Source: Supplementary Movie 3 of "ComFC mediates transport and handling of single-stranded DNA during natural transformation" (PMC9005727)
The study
The authors delete or mutate the comFC gene, already known to be needed for natural transformation, and test at which step the protein acts, from uptake of outside DNA to its integration into the chromosome. They also study its structure and biochemistry.

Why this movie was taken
It shows live bacteria lacking comFC, for comparison with wild-type (Movie 1) and comEC-deleted (Movie 2) bacteria; ComEC is the inner-membrane DNA channel. The bacteria express GFP (green). They were incubated for 7 min with 408 bp double-stranded DNA labelled with ATTO-550 (red), washed, covered with agarose and followed at 37 °C for 3 h by confocal microscopy (60X objective). Single panel, 13 frames. The frame interval and scale are not given, nor whether frames are projections or single planes.

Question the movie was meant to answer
In bacteria without comFC, where is the labelled DNA relative to the GFP-filled cells, and does its position or amount change over time?

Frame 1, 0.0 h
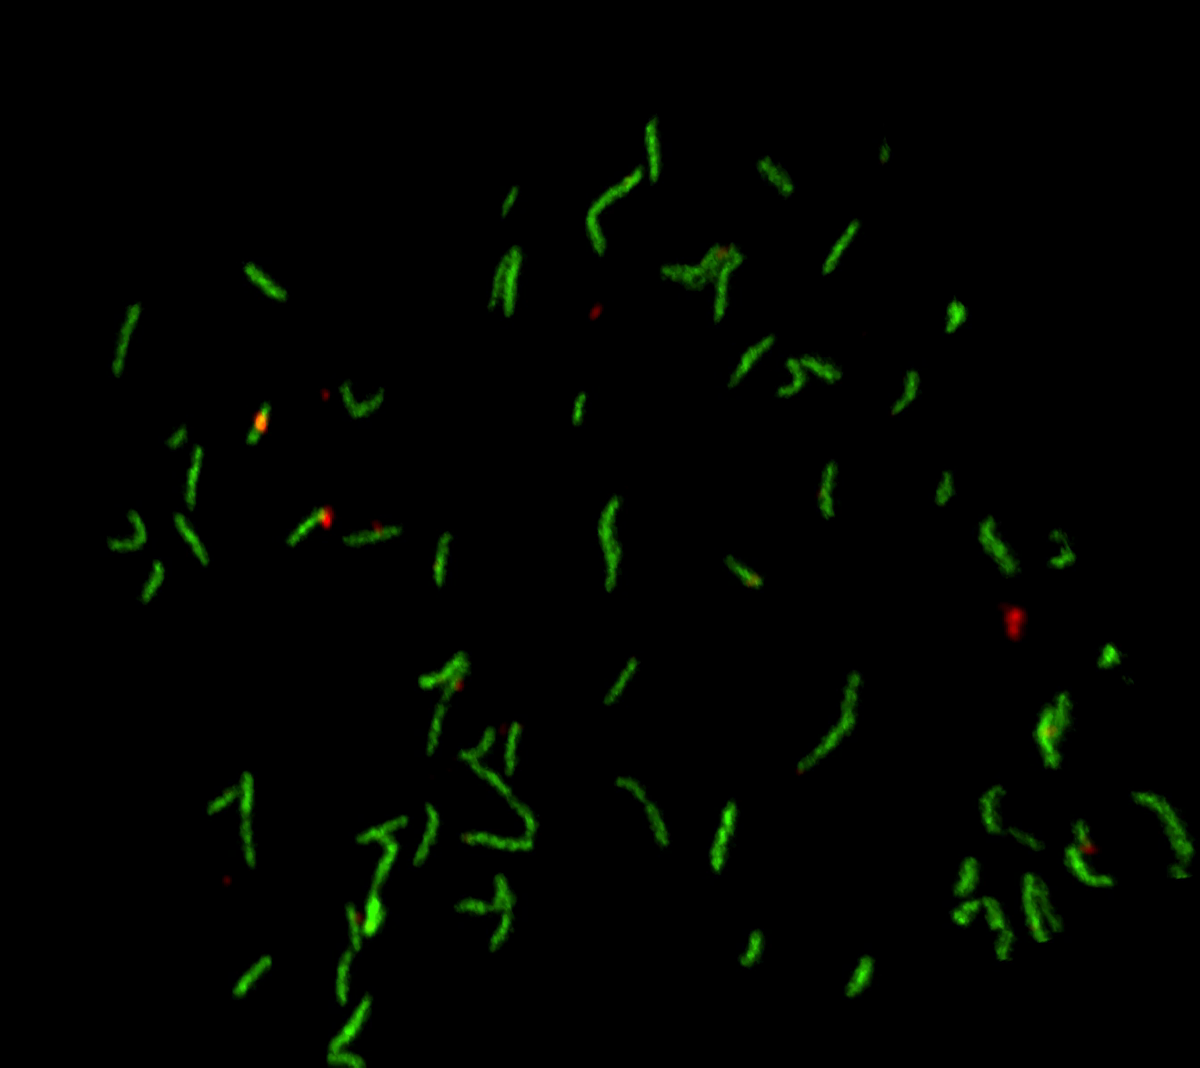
Helicobacter pylori takes up DNA in two steps. In earlier work, the ComB system, related to type IV secretion machines, brings double-stranded DNA across the outer membrane into the periplasm, where ComH binds it. ComEC then passes a single strand through the inner membrane, and DprA and RecA handle it in the cytoplasm before recombination into the chromosome. These cells lack ComFC, and the experiment asks which step fails without it. GFP marks the cytoplasm, and ATTO-550 reports the labelled strand or its dye-bearing fragments.

After the 7 min pulse, a minority of the rods carry DNA, as compact foci rather than a diffuse signal. Such foci probably represent many fragments gathered at a few uptake sites. Some sit at a pole or flank, partly outside the GFP, as expected for periplasmic DNA; others overlap it, including one intense focus in a short cell. Overlap alone does not prove entry into the cytoplasm, because the periplasm is thinner than the optical resolution and DNA above or below a cell would also overlap. A few deposits, including the large one, touch no visible cell and are probably DNA aggregates left after washing or attached to cells without GFP. Binding or uptake therefore still occurs without ComFC; later frames must show whether the foci move inward, persist or fade.

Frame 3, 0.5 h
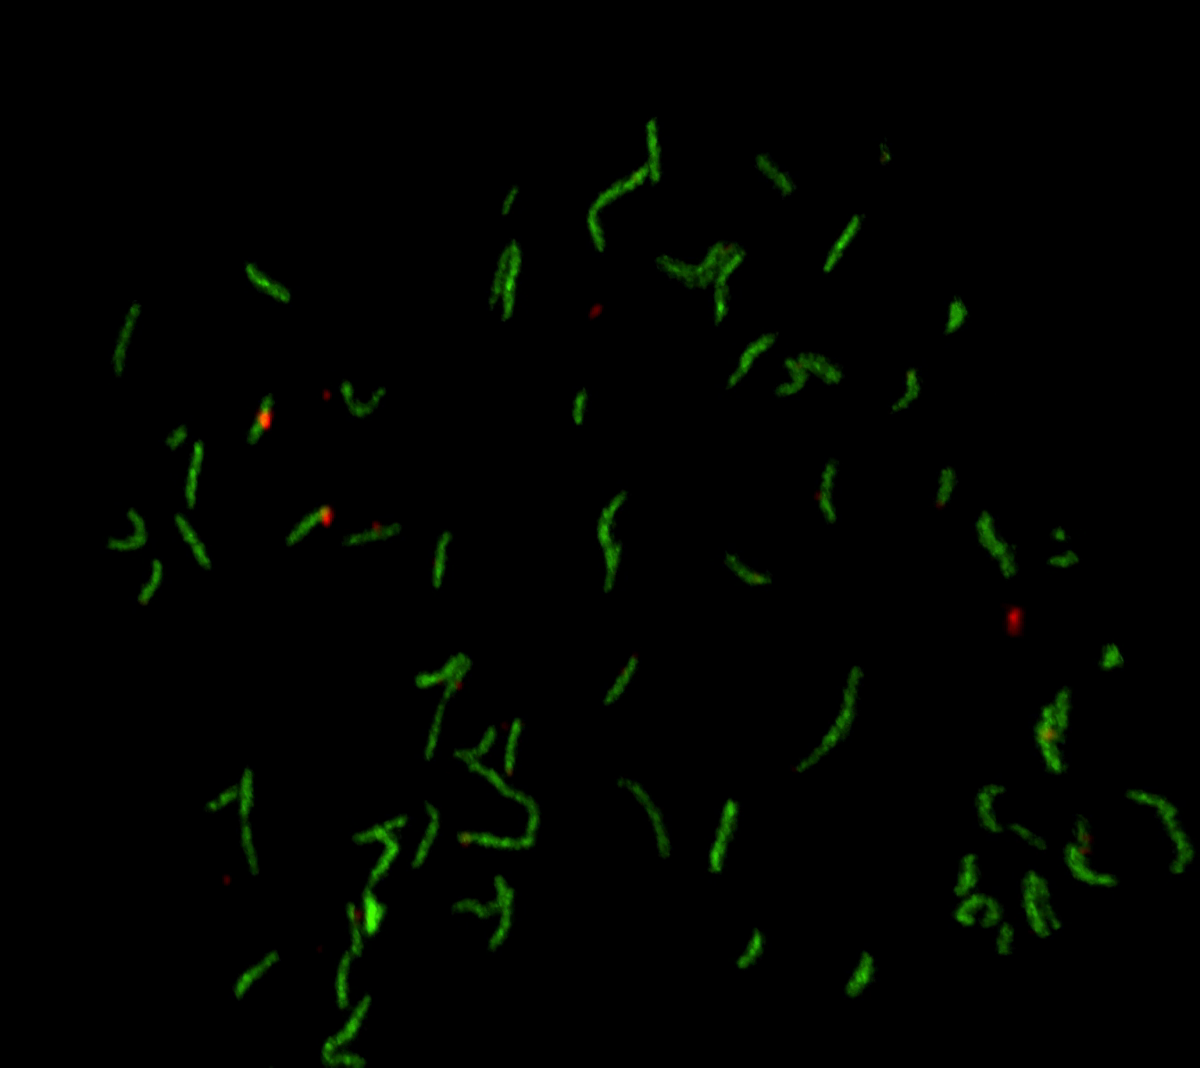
The bacteria lacking ComFC keep most of their captured DNA where it was half an hour ago, as compact foci. The strong focus at one cell's pole still projects beyond the GFP. The one in the short rod still overlaps GFP but has shifted from the rod's midline toward one flank as the rod moved slightly and lengthened, which suits DNA near the envelope somewhat better than DNA deep in the cytoplasm. No cell shows a focus dispersing through its cytoplasm. This fits DNA held in the periplasm, perhaps by ComH, but does not exclude DNA already inside and immobile.

Weaker foci are less stable: one near a rod's end dims and one beside a curved cell splits into two dimmer spots, while faint spots become visible at the flank or pole of a few others. With the free DNA washed away, the new spots are probably DNA already on or in the cells that came into focus, although late uptake of residual DNA is possible. The large cell-free deposit loses almost half its signal and GFP about 15%, so bleaching or focus drift could explain the losses without DNA processing. The rods lengthen by about 8%, so growth has barely diluted the signal.

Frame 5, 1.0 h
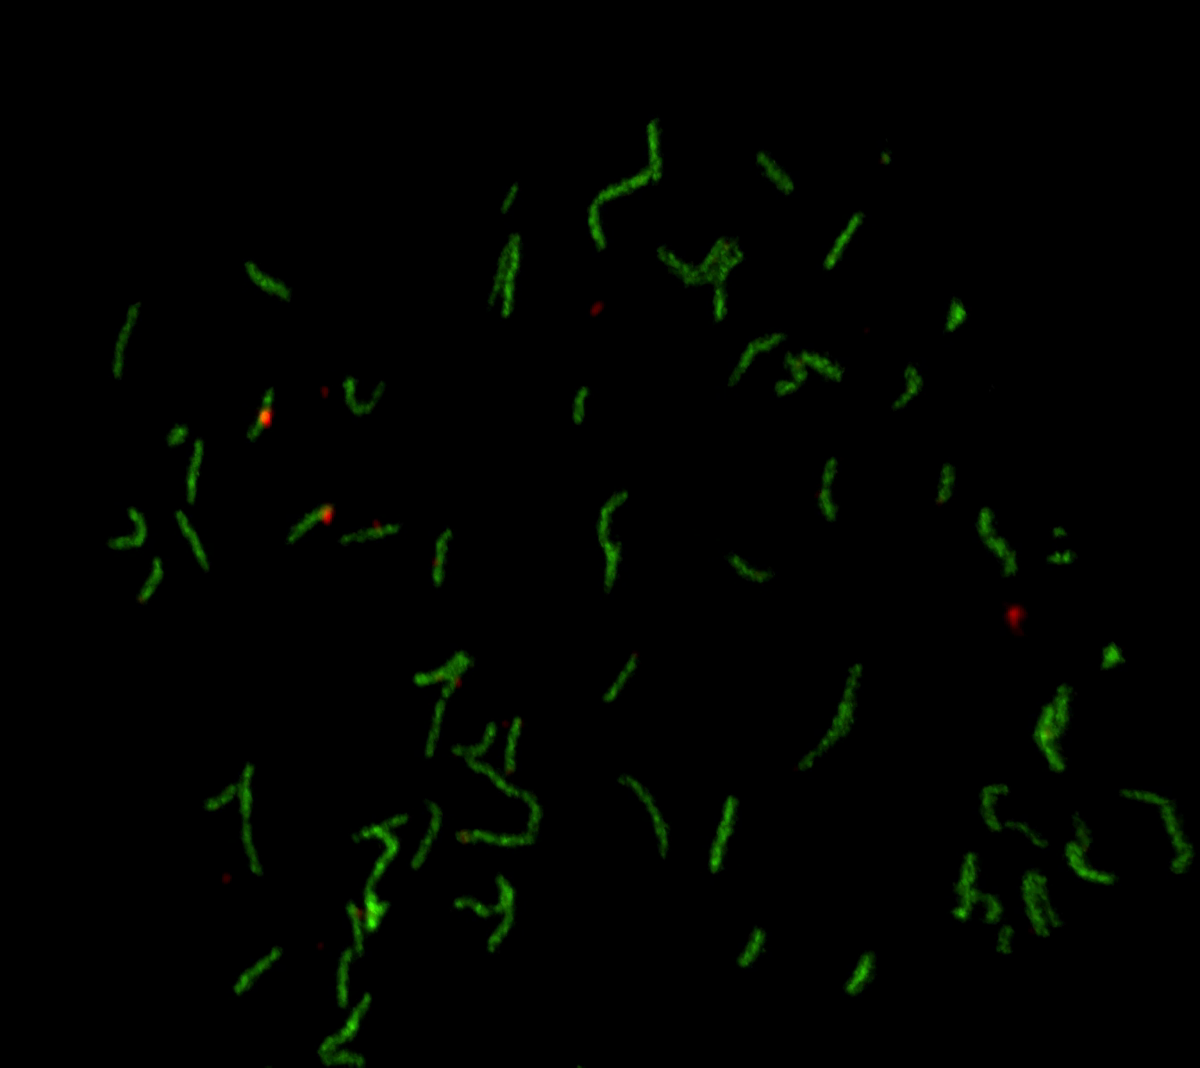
Without ComFC, the bacteria still hold their brightest DNA foci in place. The polar focus keeps projecting beyond its cell's GFP, and the one in the short rod still overlaps the GFP off its midline. Each is about 15% weaker than at 0.5 h, without spreading. DNA anchored in the periplasm would behave this way, but so would a cytoplasmic complex too large to diffuse.

The weaker signals are being lost in some cells. A faint focus in a pair of adjacent rods fades step by step to less than half, and another beside a curved cell is still visible at 0.8 h but no longer at 1.0 h. The large cell-free deposit also loses about a quarter, whereas a small cell-free spot barely changes. Signal can therefore fall without any cell acting on it, though bleaching alone should not spare one spot and erase another. Tilting of the cells or small focus shifts are the likeliest additional cause, since some neighbouring cells change outline and a faint spot appears on another rod's flank; local DNA degradation remains possible. Most rods barely lengthen, so dilution by growth is still minor.

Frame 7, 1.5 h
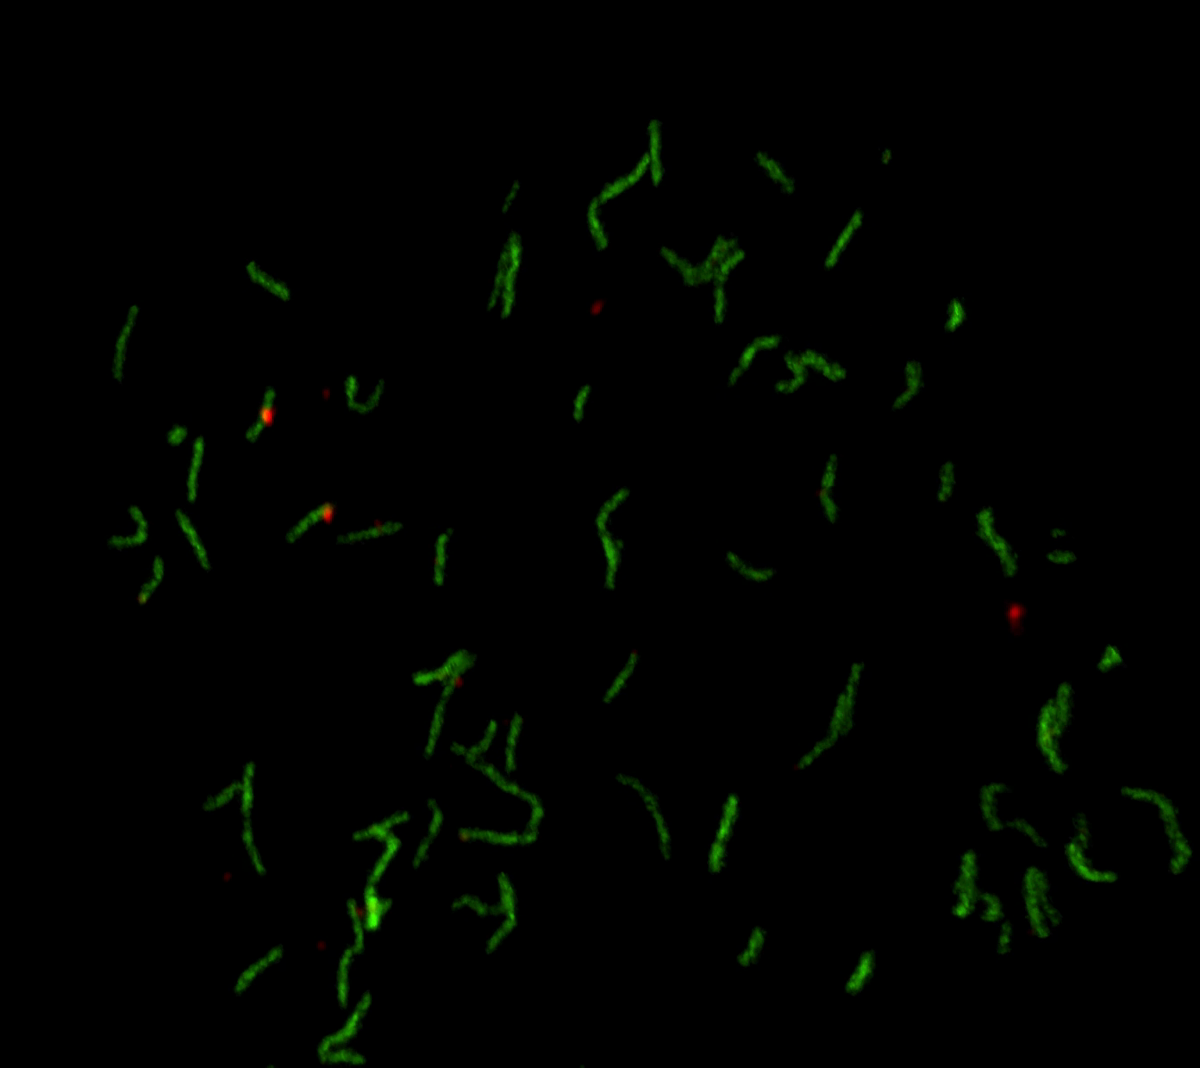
Ninety minutes in, the bacteria lacking ComFC still keep their strongest DNA foci compact and in place. The polar focus continues to project past the GFP. The focus in the short rod stays toward one flank, where it has lain since 0.5 h, with GFP visible above and below it; this suits periplasmic DNA somewhat better than DNA deep in the cytoplasm. No cell shows DNA spreading inward.

Weak foci keep changing individually. One on a small rod fades through 1.2 h and is faint by 1.5 h, and another at a neighbouring rod's end is lost. On the rod beside the polar-focus cell, a flank focus that was clear at 1.0 h loses about a third of its peak brightness, while a spot at a curved cell's pole becomes clearer. The gain fits cells tilting or drifting in focus better than steady DNA breakdown across the population, but the step-by-step loss on the flank could equally be local degradation, release or bleaching.

Most rods keep their length, but in one chain of touching cells a rod's end slips past its neighbour, suggesting modest growth or separation of cells that were joined or abutting.

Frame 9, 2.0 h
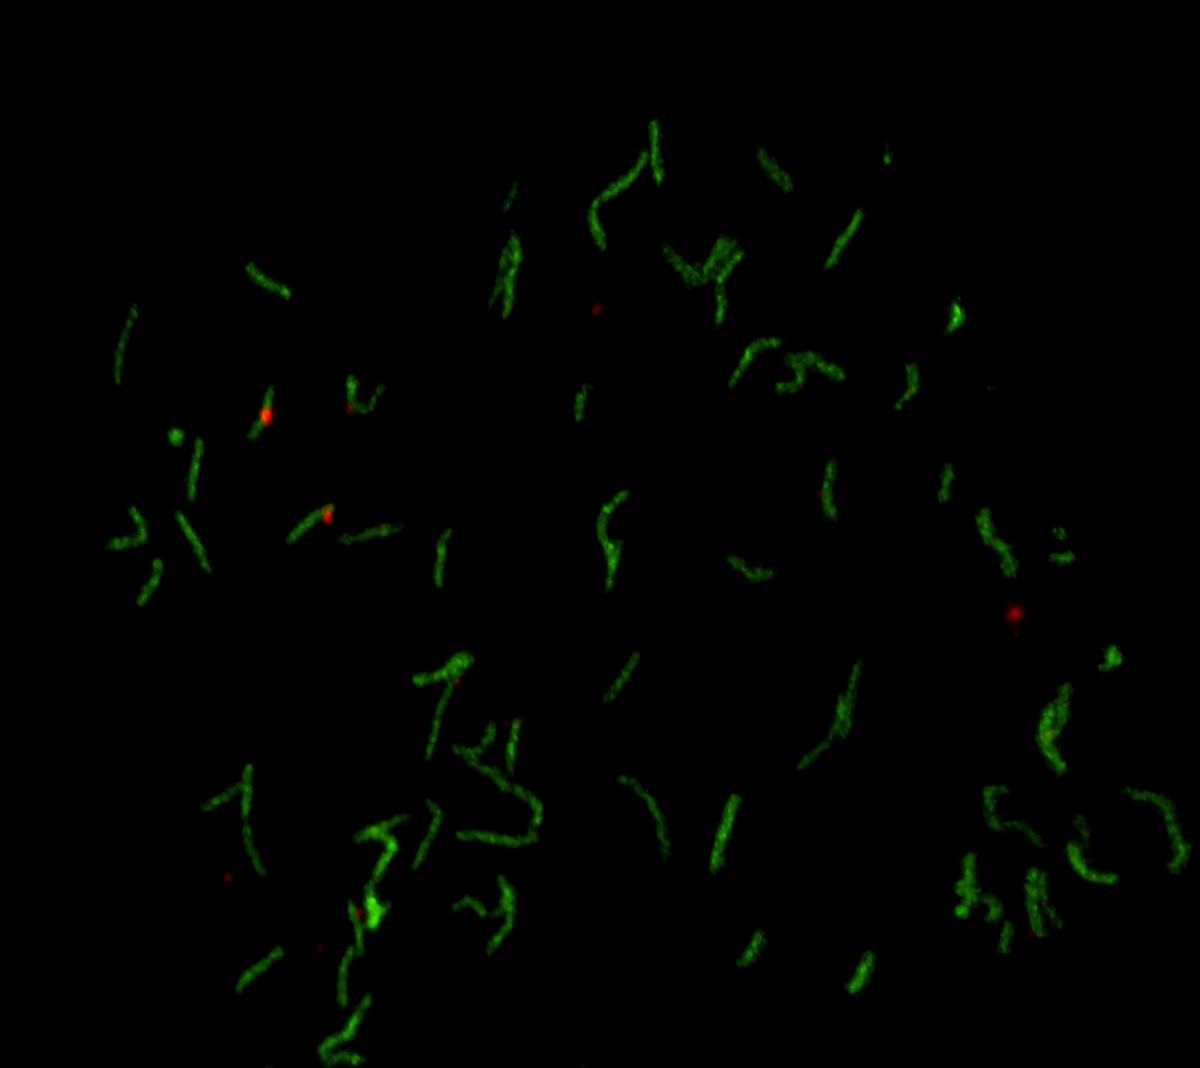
Two hours after the pulse, the bacteria lacking ComFC still hold their two strongest DNA foci as compact deposits. The polar focus still projects beyond the GFP, and the short rod's focus still overlaps it. Neither spreads through its cell, so this labelled DNA remains confined, probably in the periplasm.

The weakly labelled cells change more. The curved cell's polar spot and one at the end of a long chain are lost by 1.8 h. The first had only just become clearer, so its brief visibility suits focus or tilt better than new uptake followed by digestion. The flank focus on the rod beside the polar-focus cell is different: it has dimmed step by step since 0.5 h and is nearly gone by 2.0 h, so gradual loss of DNA or dye there is possible.

Beside the U-shaped cell, a cell-free spot disappears between 1.8 and 2.0 h as an equally bright spot appears against that cell's flank, about half a rod length away. Loose DNA may have drifted onto its surface, but the frames cannot link the two spots or show import.

One small unlabelled rod has become a round, brighter body by 2.0 h while most cells dim, either turning coccoid or tipping upright. Most rods change little in length, so growth has still diluted the DNA little.

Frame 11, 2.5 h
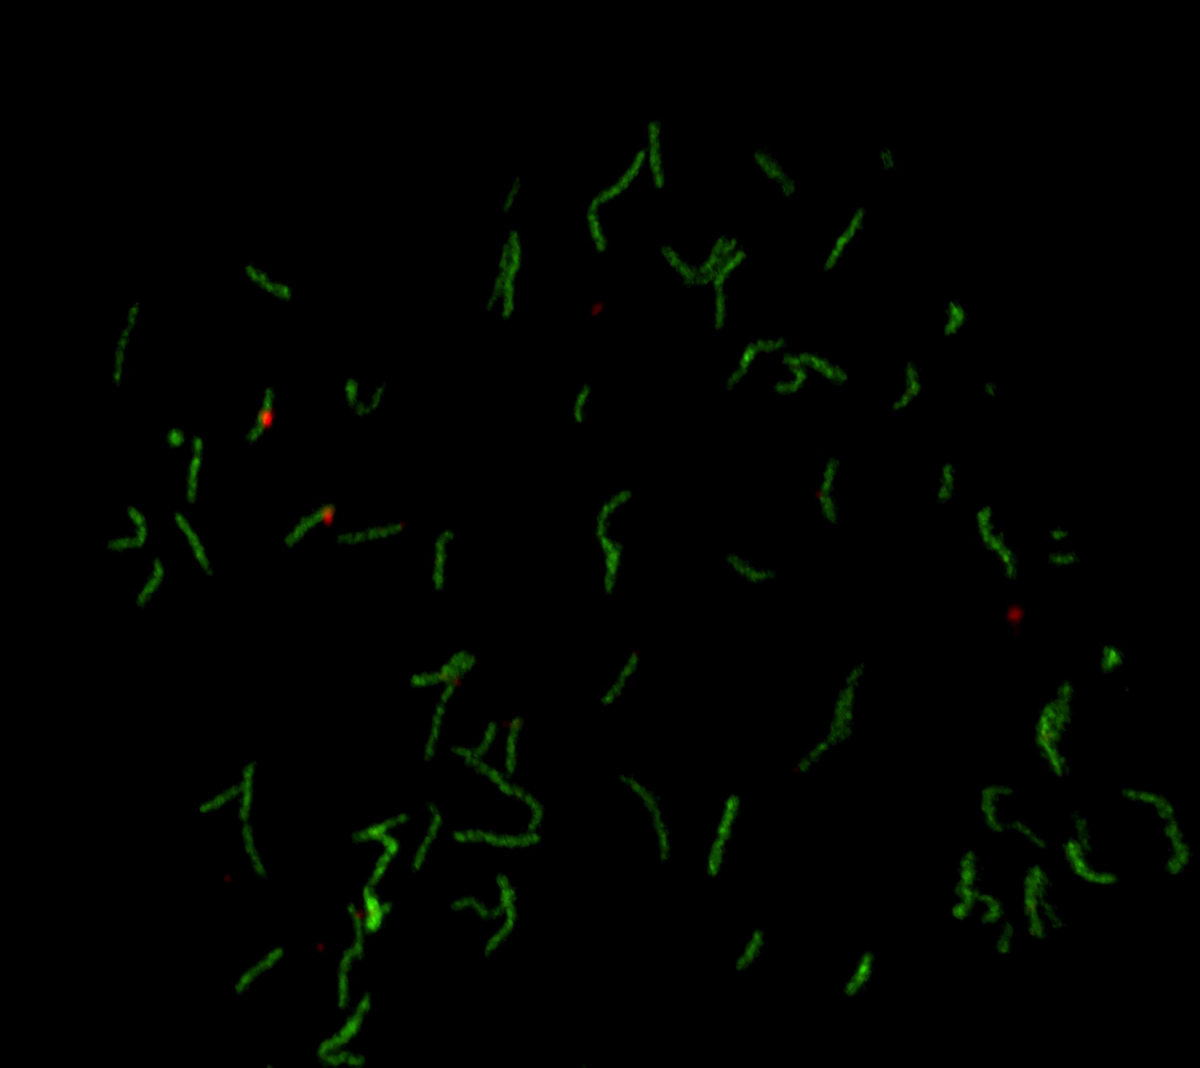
The bacteria lacking ComFC still do not redistribute their main DNA stores two and a half hours after the pulse. The polar focus keeps projecting beyond its cell's GFP and the short rod's focus stays compact over it, so a stable holding site, probably the periplasm, remains the simplest reading, though not proven.

The spot that had appeared on the U-shaped cell's flank is gone by 2.2 h, and no signal spreads into that cell's cytoplasm. If it was loose DNA, it probably touched the surface only briefly; movement out of focus is equally possible. On the rod beside the polar-focus cell, a spot appears at the tip at 2.2 h and is still there at 2.5 h, while the older flank focus on the same rod fades further. DNA may have shifted along the envelope, or a separate deposit may have come into focus or attached; both spots are seen at 2.2 h, so a simple jump is not shown. The tip spot lies at the GFP edge, not within the cell.

Two small cell-free spots near the chained cells change in opposite directions, one dimming and the other becoming slightly clearer. Focus shifts can therefore alter weak signals without cellular processing. The rods hardly lengthen, so growth still dilutes the DNA little.

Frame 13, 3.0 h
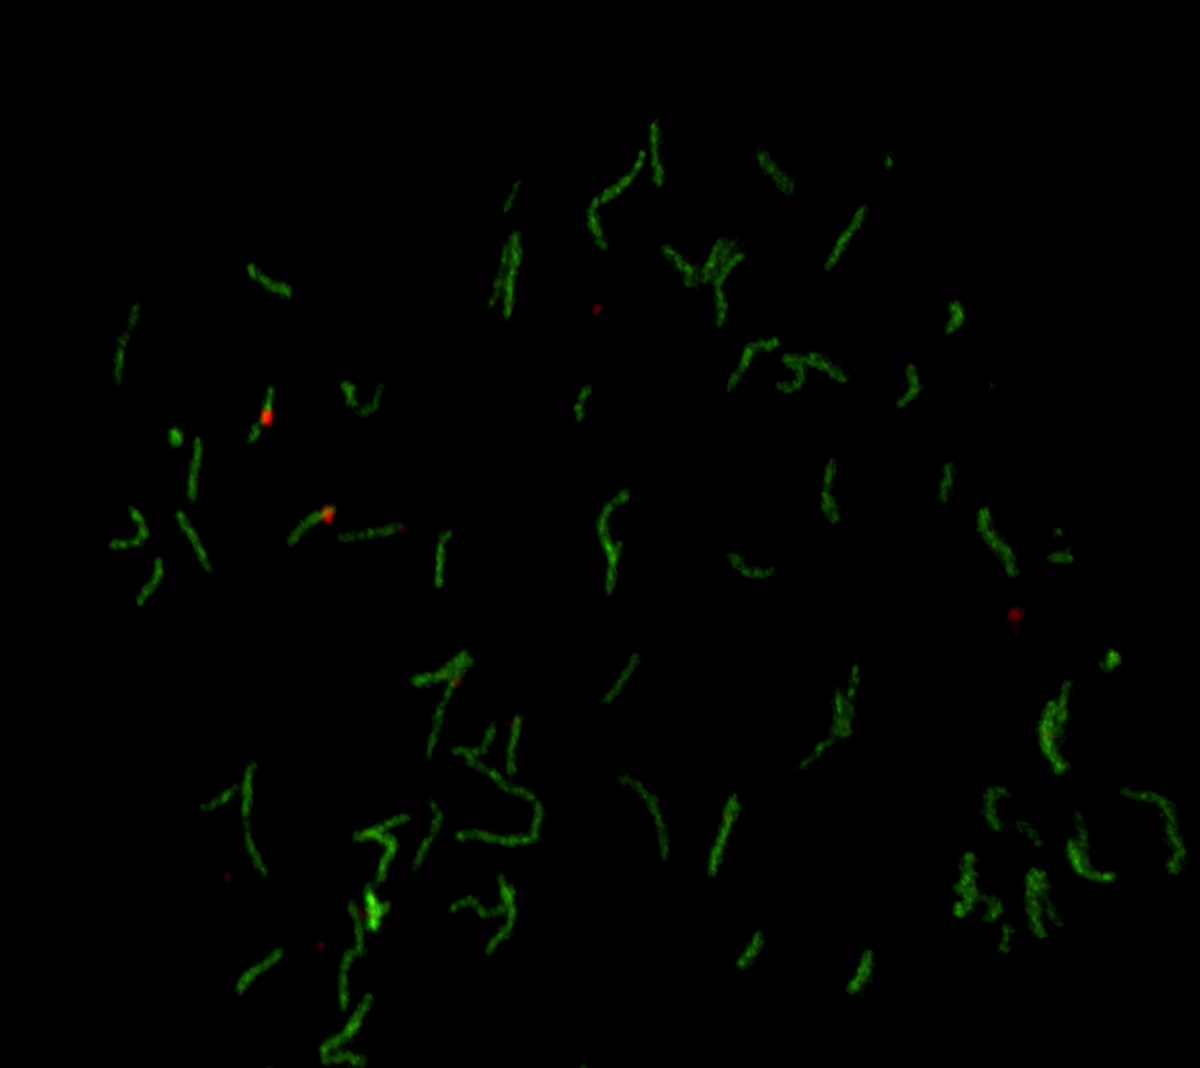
Three hours after the pulse, the bacteria lacking ComFC still keep their main DNA stores in place. The polar focus projects beyond its cell's GFP and the short rod's focus stays compact over its cell, both still bright, so these cells have neither dispersed nor visibly cleared that labelled DNA. Persistent dye does not prove the DNA is intact.

The weak foci again behave individually. One on a rod's flank is gone by 2.8 h, and another near a rod's pole fades over the interval, while spots at another rod's tip and among touching cells remain. Focus shifts or local loss could explain this; neither cell shows signal spreading into its cytoplasm.

Overall, cells without ComFC can capture and retain DNA, which suits a block after outer-membrane uptake, probably at or near inner-membrane transport. Trapping inside the cytoplasm is not excluded, and import too faint to detect could be missed; comparison with wild-type and comEC-deleted cells is needed.

